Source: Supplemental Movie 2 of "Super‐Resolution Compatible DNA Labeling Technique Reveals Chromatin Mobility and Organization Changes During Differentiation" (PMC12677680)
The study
The authors made a far-red nucleotide (silicon rhodamine-dCTP) that a synthetic transporter, SNTT1, carries into living cells. Replicating cells build it into new DNA, marking chromatin foci. They use it to study chromatin in human induced pluripotent stem cells (iPSCs), neural stem cells (NSCs) derived from them, and neurons.

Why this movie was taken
It is the live recording used to compare the three cell stages. Three panels, left to right: IPSC, NSC, neurons. Magenta ("Sir-dCTP") is DNA labelled during replication; cyan is a live dye for total DNA. iPSCs and NSCs were labelled for 15 min and imaged 1–2 h later; the neurons came from labelled NSCs kept in differentiation medium for 10 days. Airyscan microscopy at 37 °C, 5 z-planes per channel, one frame every 5 s, 200 frames; the clock runs from 0 to 995 s. Whether a single plane or a projection is shown is not stated. Scale bar 5 µm.

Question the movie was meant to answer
How do the labelled chromatin foci and the nuclei behave over time in each of the three cell types?

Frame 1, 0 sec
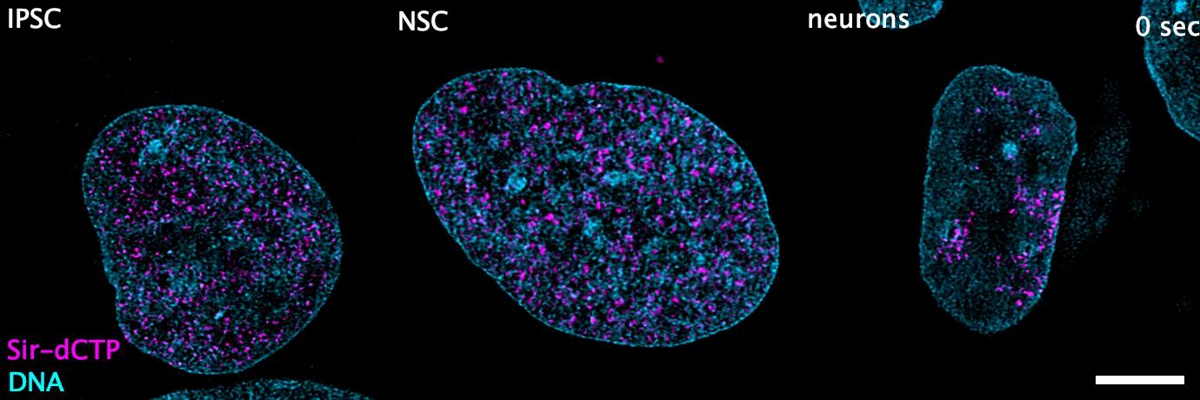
Each nucleus holds chromosomes as folded chromatin fibres. These are tethered in places to the lamina, jostled by thermal and ATP-dependent forces, and carried along when the cytoskeleton moves or deforms the whole nucleus. A 15-min SiR-dCTP pulse marks only DNA copied in that window, so each focus is a replicated stretch of chromatin whose motion can be followed against total DNA. The movie asks whether that motion, and the nucleus itself, differ between pluripotent, neural stem and neuronal states.

The iPSC and NSC were evidently in S phase during the pulse: SiR-dCTP foci fill their interiors while the DNA-dense rim carries relatively few. That resembles the early-S pattern known from other cells, in which open chromatin replicates before most lamina-bound heterochromatin. The NSC nucleus is the largest, about 23 by 15 µm.

The neuron's nucleus is narrower, roughly 8 by 15 µm, and its foci sit in a few patches separated by unlabelled chromatin. Probably its labelled precursor divided more than once, sorting labelled and unlabelled chromatids into daughters, so the patches would be parts of individual chromosome territories, as seen in HeLa cells grown on after a replication pulse [PMC3244381]. Compact DNA clumps in all three are probably heterochromatin, and the DNA-poor areas may be nucleoli. One frame cannot yet reveal mobility.

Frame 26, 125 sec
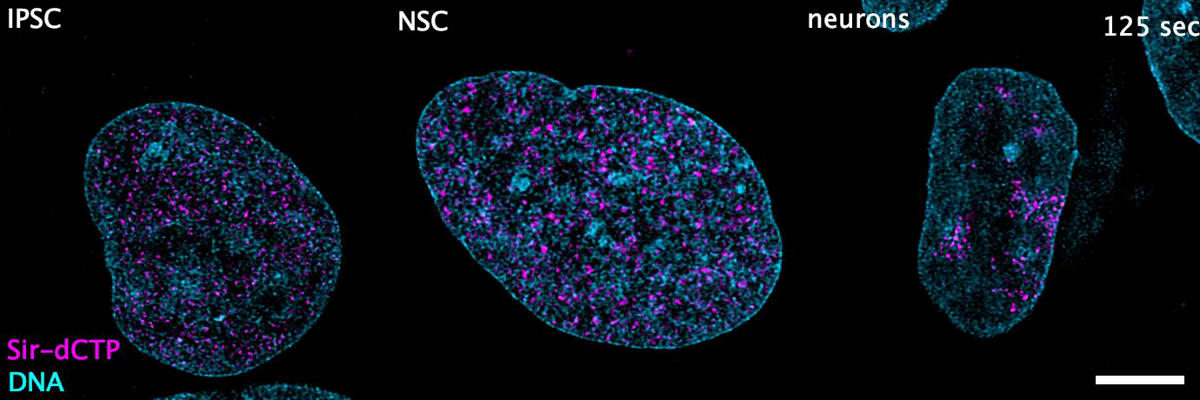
Over these two minutes chromatin moves locally within a large-scale layout that holds in all three nuclei, and the amount of local change differs between them. In the iPSC, the compact DNA clumps and the DNA-poor region across the lower half keep their places, while the SiR-dCTP pattern around them partly rearranges: roughly half to two-thirds of its brightest foci can still be matched after following the nucleus. In the NSC, over nine in ten can. This fits constrained motion, in which thermal and ATP-dependent forces jostle each labelled segment but the polymer and its attachments stop it wandering far. Foci slipping in and out of the thin optical section could add to the iPSC's greater change. Its SiR-dCTP signal falls by nearly a fifth while total DNA hardly dims, so bleaching is likelier than lost DNA.

The NSC nucleus shifts only about 0.2 µm and keeps its notch. The neuron's labelled patches stay separate and most of their bright foci persist, which supports their being parts of chromosome territories, while its envelope smooths slightly at the upper shoulder, perhaps under cytoskeletal forces. With one nucleus per stage, this difference cannot yet be assigned to the stage.

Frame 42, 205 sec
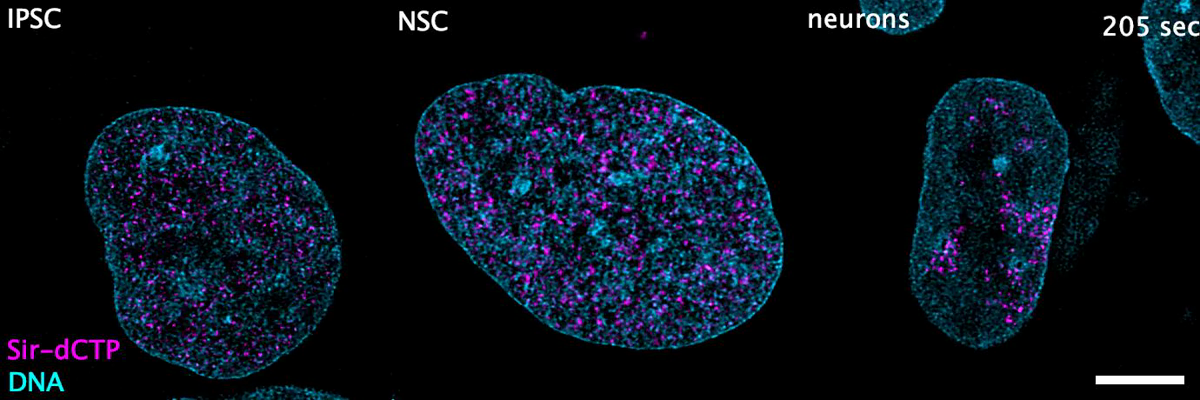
The neuron's nucleus is now moving as a unit. It travels roughly 0.9 µm obliquely, partly along its long axis, while neighbouring nuclei stay nearly put, so this is not stage drift. Movement along the axis comes mostly between 150 and 180 s and then nearly stops. The compact DNA clump and the SiR-dCTP patches travel with the envelope and keep their arrangement, as expected if chromatin is mechanically coupled to the lamina. Focus displacement here is therefore mostly transport of the nucleus, which must be subtracted before judging chromatin mobility.

The uneven pace suggests intermittent cytoskeletal force, probably from microtubule motors or actomyosin acting through LINC complexes, as in nuclear movement in other neurons. With no cytoplasmic label, movement of the whole cell body is equally possible.

The iPSC nucleus starts to turn counter-clockwise, by about 2–3°, carrying its DNA clumps and foci round together; part of what looks like shifting foci is therefore rotation. The NSC barely shifts, and it keeps its notch, DNA clumps and nearly all its bright foci, so its chromatin is locally well constrained.

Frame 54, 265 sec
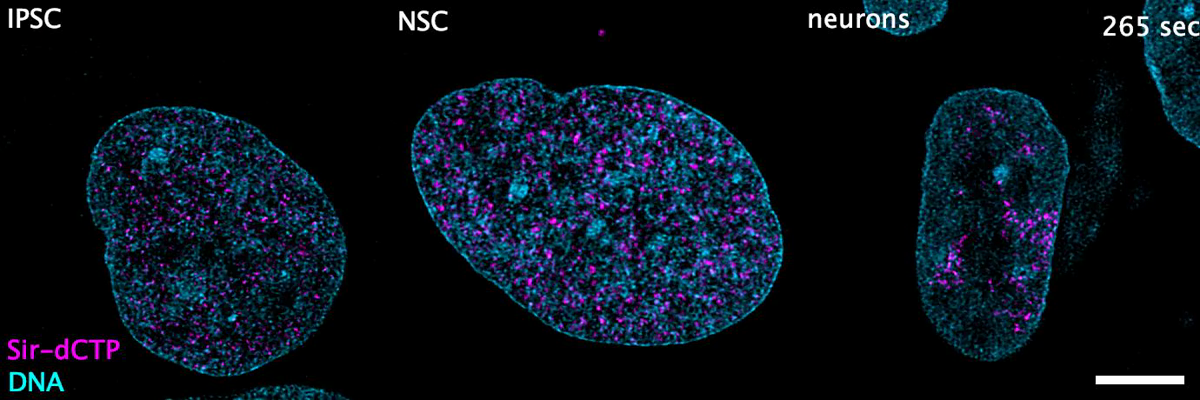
The neuron's nucleus takes a second step, so its motion really is uneven. It hardly advances for about 40 s, then moves along its long axis, covering most of a total of roughly 0.5 µm between 235 and 265 s. It slides past a faint adjacent nucleus that hardly moves; a brighter neighbour shifts about 0.2 µm the same way, so a small part could be shared. One flank draws in by a few tenths of a micrometre, perhaps from cytoskeletal squeezing or a changed optical section. Renewed pulling or pushing, with pauses while load builds or motors re-engage, is a plausible cause, but the driver is unlabelled.

The compact DNA clump, the focus just beneath it and the SiR-dCTP patches ride along with little relative change. Most bright neuronal foci remain recognisable through the step, so chromatin is carried largely as a connected body.

The NSC nucleus also turns, counter-clockwise by about 2°, with its notch, DNA clumps and foci keeping their arrangement. The iPSC turns about 2° further the same way and its outline flexes slightly.

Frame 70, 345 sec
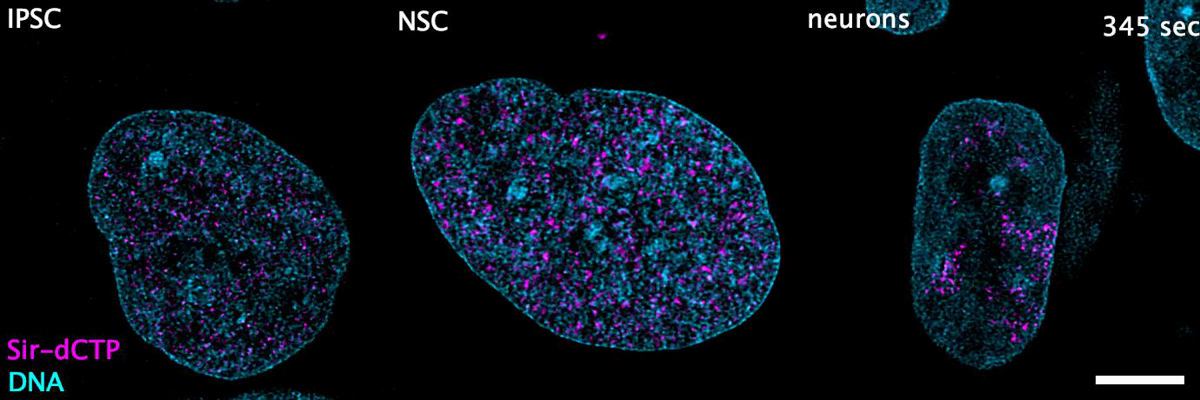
The neuron's nucleus keeps travelling in the same direction along its long axis, now as a fairly even drift rather than a step. It gains about 0.6 µm over 80 s. This tempers the earlier step-and-pause picture: the driving force probably varies in strength rather than simply switching on and off. Its neighbours shift only 0.2–0.3 µm the same way, so most of the travel belongs to this nucleus. The envelope's upper shoulder, next to the faint neighbouring nucleus, becomes more angular. Local cytoskeletal pulling or contact could do this, though a changed optical section remains possible.

The compact DNA clump, its nearby focus and the SiR-dCTP patches advance almost the same distance as the leading features of the nucleus, without visible mixing, so the chromatin still moves as a connected body.

The iPSC nucleus now turns most clearly, counter-clockwise by another 4° or so and about 10° since the start. DNA clumps and foci swing round together with their large-scale layout intact, so this is rotation of the nucleus rather than flow of chromatin inside it. Microtubule or actin forces on the envelope could supply the torque, but neither is labelled. The NSC barely moves and keeps its three DNA clumps.

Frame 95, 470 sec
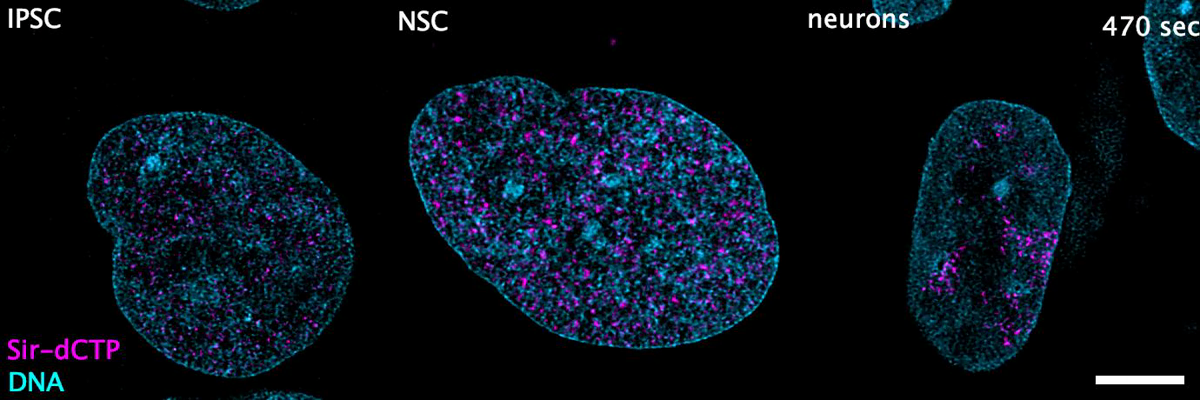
The iPSC nucleus is deforming as well as turning: the shallow indentation on one flank becomes a distinct fold, clearest from about 410 s, while the opposite flank bulges outward by roughly 0.2 µm and the whole nucleus turns a further 2° or so counter-clockwise. Local actomyosin or microtubule force on a compliant lamina could do this; undifferentiated stem cells are known to lack A-type lamins [PMC3344930], which makes nuclei easier to deform. Tilt through the optical section could also sharpen the fold. The compact DNA clump and DNA-poor region persist, so neither change has rearranged large-scale chromatin. The SiR-dCTP signal is now little more than half its starting level while total DNA stays near its own, which points to bleaching rather than lost DNA.

The neuron's nucleus gains only about 0.3 µm along its long axis, stops near 425 s and has begun to edge back. It also tilts slightly: the DNA clump shifts one way and the lower SiR-dCTP patches mostly the other, consistent with rotation of connected chromatin. Its angular shoulder rounds after about 430 s, so that distortion was reversible.

The NSC keeps its notch, DNA clumps and nearly all its bright foci.

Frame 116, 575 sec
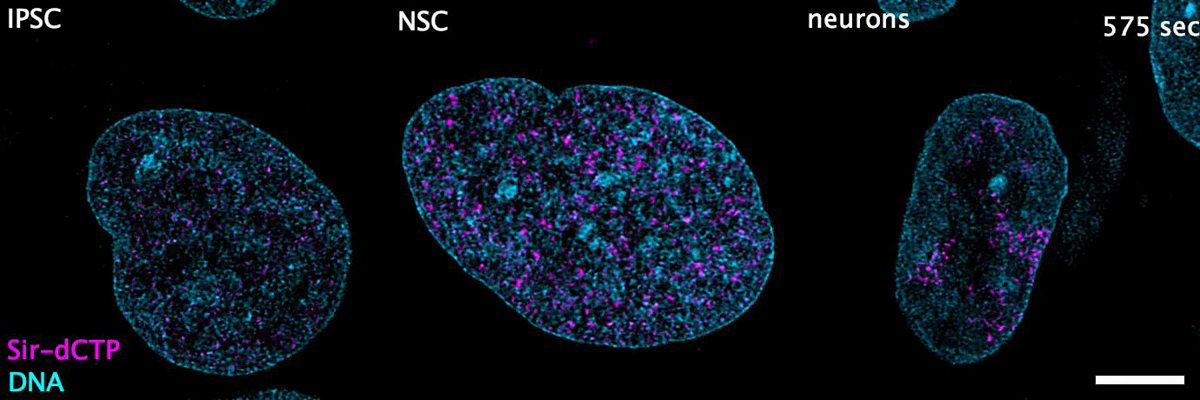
The neuron's nucleus has turned back: it retreats along its long axis by about 0.3 µm, while swinging around its upper part by roughly 5°. Its lower end drifts sideways, carrying the lowest bright SiR-dCTP focus nearly 1 µm, while the compact DNA clump moves only about 0.35 µm. Retreat and swing are gradual, and a brighter neighbouring nucleus shifts slightly the opposite way, which argues against stage drift. Opposing microtubule motors could do both: in mouse cerebellar granule cells the nucleus makes frequent backward steps, and kinesin-1 is reported to rotate it [PMC11310688]. Neither motor is labelled here. The angular shoulder reappears from about 520 s, so this part of the envelope deforms repeatedly. The patches stay separate and keep their internal arrangement, so most focus displacement still reflects nuclear rotation and transport.

The NSC shifts about 0.4 µm toward its smaller lobe, the end beyond the notch, with its notch and three DNA clumps together, again as a connected body. The iPSC's fold persists, so it outlasts a brief flicker, and its rotation slows to a near stop after about 500 s; its DNA clump looks more elongated, either through local deformation or a changed optical section.

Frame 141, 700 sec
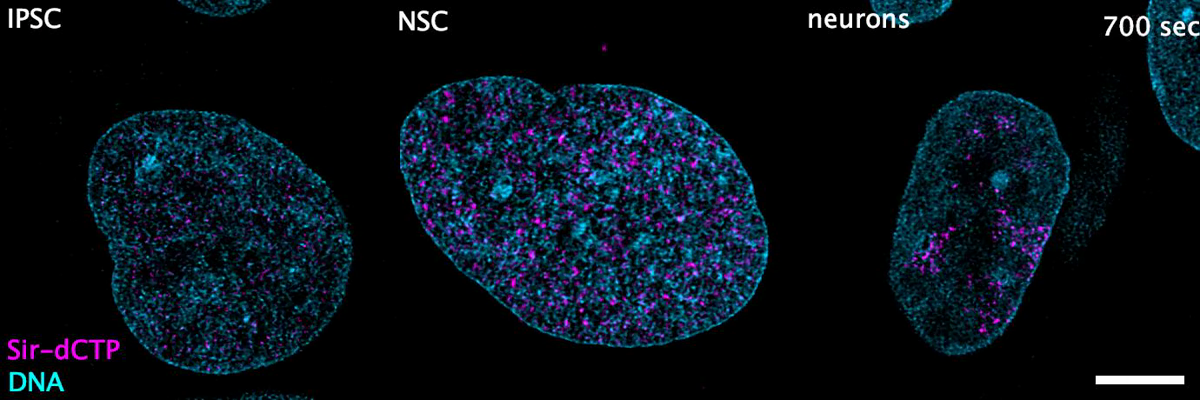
The neuron's nucleus keeps retreating along its long axis, unevenly: its lower end draws back by about 0.6 µm and its upper end by only 0.2 µm, so the nucleus shortens slightly. The swing around the upper part continues more slowly, adding about 2°. The lower SiR-dCTP patches therefore move roughly 0.5 µm, mostly back along the axis and partly sideways, while the compact DNA clump moves only about 0.2 µm. The patches remain separate and most bright foci persist, so transport, rotation and mild compression of the nucleus explain most of their displacement. The force is unlabelled.

The NSC nucleus creeps about 0.3 µm toward its smaller lobe, at a steady pace. Its bright SiR-dCTP foci keep their arrangement almost completely and travel with the envelope and DNA clumps. This supports transport of a connected chromatin body with very small local motion superimposed. A shallow dent on the far flank sharpens slightly, perhaps from cytoskeletal pressure or a changed optical section.

The iPSC nucleus turns back slightly, by about 2°. Its fold becomes shallower, and its DNA clump looks more compact again. Both shape changes therefore seem reversible, although tilt through focus could produce the same effect.

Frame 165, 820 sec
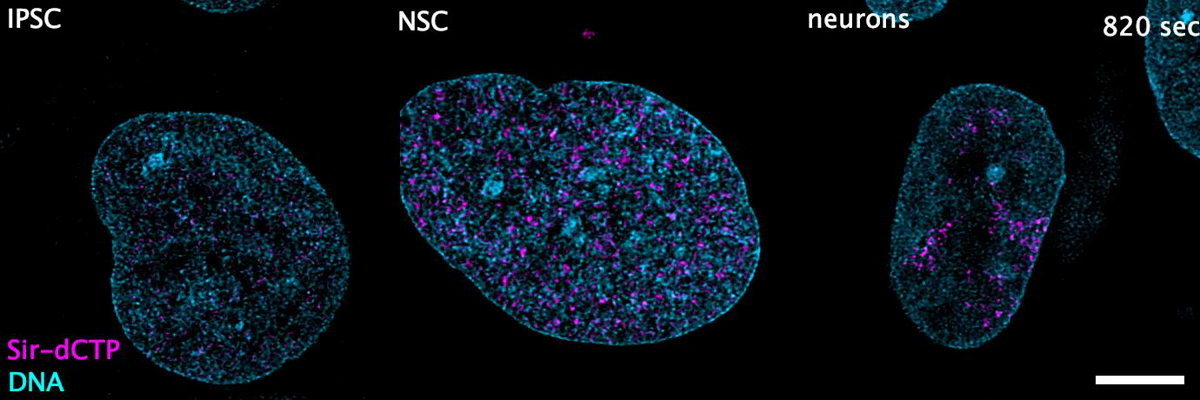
The NSC nucleus is now the clearest traveller, moving faster than before. Its notch, far flank and main DNA clump advance together by about 0.5 µm toward its smaller lobe, steadily until about 800 s. Its bright SiR-dCTP foci travel as far as the clump and keep their arrangement. This strengthens the case for chromatin carried as a connected body. Cytoskeletal force or movement of the cell could do this, but no neighbouring nucleus lies in this field, so stage drift is also possible.

The neuron's swing stops and starts to reverse, and its nucleus keeps retreating along its long axis, by about 0.4 µm, mostly after 760 s. Its bright neighbour moves about 0.4 µm the opposite way, so the retreat is its own. Patches and clump ride along, and the clump stays compact.

The iPSC nucleus changes both shape and direction of turning. Its lower end moves out roughly 0.35 µm while its upper end hardly moves, and after about 750 s the nucleus turns clockwise by 4–5°, undoing part of its earlier rotation. Its DNA clump shifts inward with the adjacent flank. A reversing torque on a soft nucleus fits this, although tilt through focus could contribute.

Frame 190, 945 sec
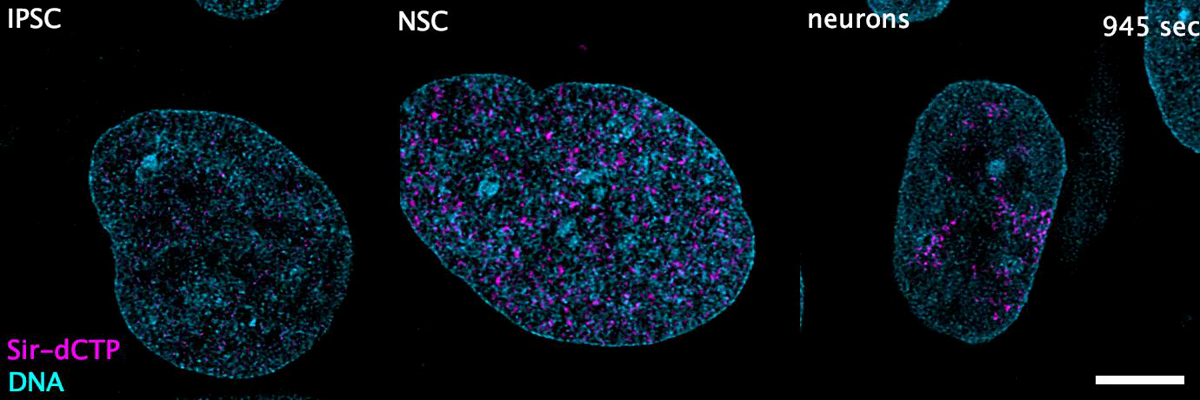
The iPSC nucleus turns counter-clockwise again, by about 6°, and reverses its earlier lengthening: its lower flank draws back by up to 0.4 µm, mostly after 860 s, while the upper flank opposite the fold moves out by about 0.2 µm. Its DNA clump returns outward by about 0.3 µm, somewhat farther than the adjacent envelope, so some chromatin probably shifts within a reversibly deforming nucleus, although tilt could contribute. The nucleus below, which had slipped almost out of view, comes back while the one above moves closer, so crowding may help turn and squeeze it.

The neuron's nucleus pauses until about 865 s, then retreats another 0.3 µm or so along its long axis. Its bright neighbour shifts a similar amount the same way but the faint one does not, so part of this may be shared movement. The earlier swing reverses: the lower end comes back sideways by about 0.5 µm while the clump hardly moves sideways, a turn of 3–4°. The patches remain separate and recognisable after more than 15 minutes of transport, as expected for connected territories.

The NSC continues toward its smaller lobe but slows, its far flank and main DNA clump each moving about 0.25 µm.

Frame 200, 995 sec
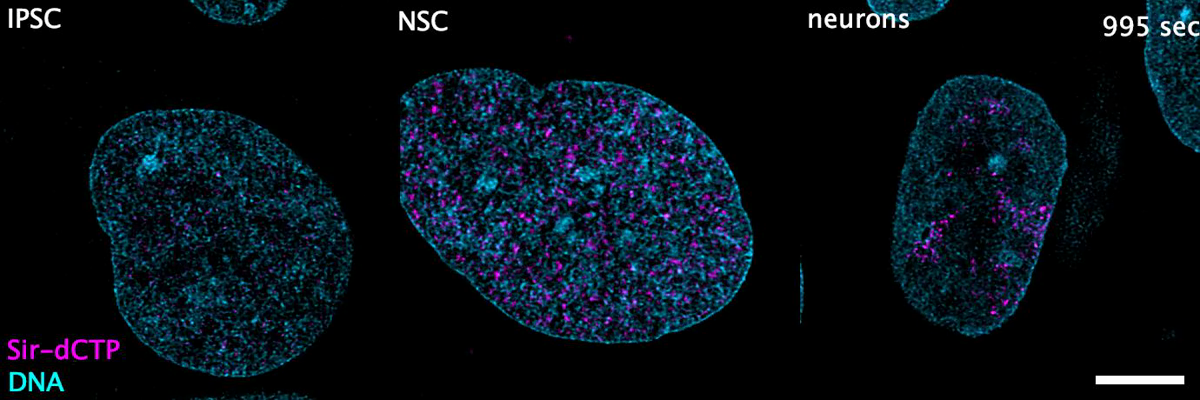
The NSC nucleus changes direction: over these 50 s its upper envelope, main DNA clump and bright SiR-dCTP foci advance together by about 0.25 µm, now mostly toward the flank that carries the notch and only slightly toward the smaller lobe. More than nine in ten bright foci, including a short chain below the clump, stay recognisable. That again fits a connected chromatin body with little internal rearrangement.

The neuron's nucleus retreats another 0.3 µm or so along its long axis, with its clump and separate patches riding along, while its larger neighbour barely shifts. The unlabelled cytoskeletal force is probably still acting. The iPSC neither turns nor deforms much: its fold and main clump persist, while its SiR-dCTP signal is only about a third of its starting level, probably from bleaching, since total DNA has dimmed by only a tenth.

Across the recording, all three nuclei keep their large-scale chromatin layout while moving differently: the iPSC mostly rotates and flexes, the neuron advances, swings and retreats, and the NSC is displaced almost rigidly. The fine SiR-dCTP pattern changes most in the iPSC and least in the NSC. With one main nucleus per stage, these differences cannot be assigned to differentiation without tracking more cells.

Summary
Folded chromatin is held in place by its own connectivity and by attachments to the lamina, while thermal and ATP-dependent forces jostle it and outside forces move, turn or bend the nucleus. SiR-dCTP marks the DNA that was copied during the pulse. In all three nuclei the large-scale layout lasted 995 s. Fine foci rearranged clearly in the iPSC and very little in the NSC.

The neuron's nucleus moved about 2.2 µm along its long axis by 425 s, at an uneven pace, then reversed. While retreating it swung about its upper part by roughly 7° until 700 s and partly swung back; by 995 s its DNA clump had returned about 1.5 µm. Its patches rode along and stayed separate.

The iPSC nucleus rotated about 14° counter-clockwise by 500 s, turned back 4–5° around 750–800 s, then turned again to about 15°. It also folded by 470 s, lengthened by 820 s and drew back by 945 s.

The NSC nucleus shifted about 1.6 µm toward its smaller lobe, mostly after 470 s. With no neighbour for reference, stage drift remains possible.

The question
Partly answered. The iPSC nucleus rotates and flexes in place (125, 345, 500 and 820 s). The neuron's nucleus travels, swings and reverses (0, 425, 700 and 995 s); its large neighbour drifts by up to 1 µm, but on a different time course. The NSC nucleus is carried almost rigidly (470, 820 and 995 s).

Once nuclear motion is followed, over nine in ten bright NSC foci can be matched across 125 s, most in the neuron, and roughly half to two-thirds in the iPSC. The paper's Supplemental Movie 3, which removes nuclear motion, agrees: patterns at 0 and 495 s overlap closely in the NSC and neuron, but only partly in the iPSC. This suggests more local change in the iPSC. It is not a proven stage difference: there is one main nucleus per stage, foci leave the optical section, and the iPSC's turning, deformation and fading may add to the change.

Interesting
1. The neuron's nucleus reverses and swings (0, 425, 700 and 995 s). In mouse granule neurons, dynein and kinesin-1 both drive the nucleus, which often steps backward and rotates [PMC11310688]; actomyosin or movement of the whole cell body could also do this. I am confident of the reversal but not of the cause. Test: label membrane, centrosome and microtubules, then inhibit dynein, kinesin or myosin II, or disrupt LINC complexes.

2. The neuron's label lies in a few lasting patches. These could be chromosome territories that inherited labelled strands through several divisions, as in pulse-labelled HeLa cells [PMC3244381]. I am moderately confident. Test: chromosome painting with SiR-dCTP, and counting divisions by lineage tracking or dye dilution.

3. The iPSC's foci both rearrange fastest and fade most: its SiR-dCTP signal falls to about a third by 995 s while its total DNA keeps about nine-tenths; the NSC and neuron keep about three-quarters or more of their SiR-dCTP. Steady fading from the first minutes points to bleaching, perhaps because iPSC foci contain fewer dyes or received more light. The faster rearrangement is already present in the first two minutes, so fading alone is unlikely to explain it. Test: compare many nuclei per stage with matched illumination, full z-stacks and rotation removed.

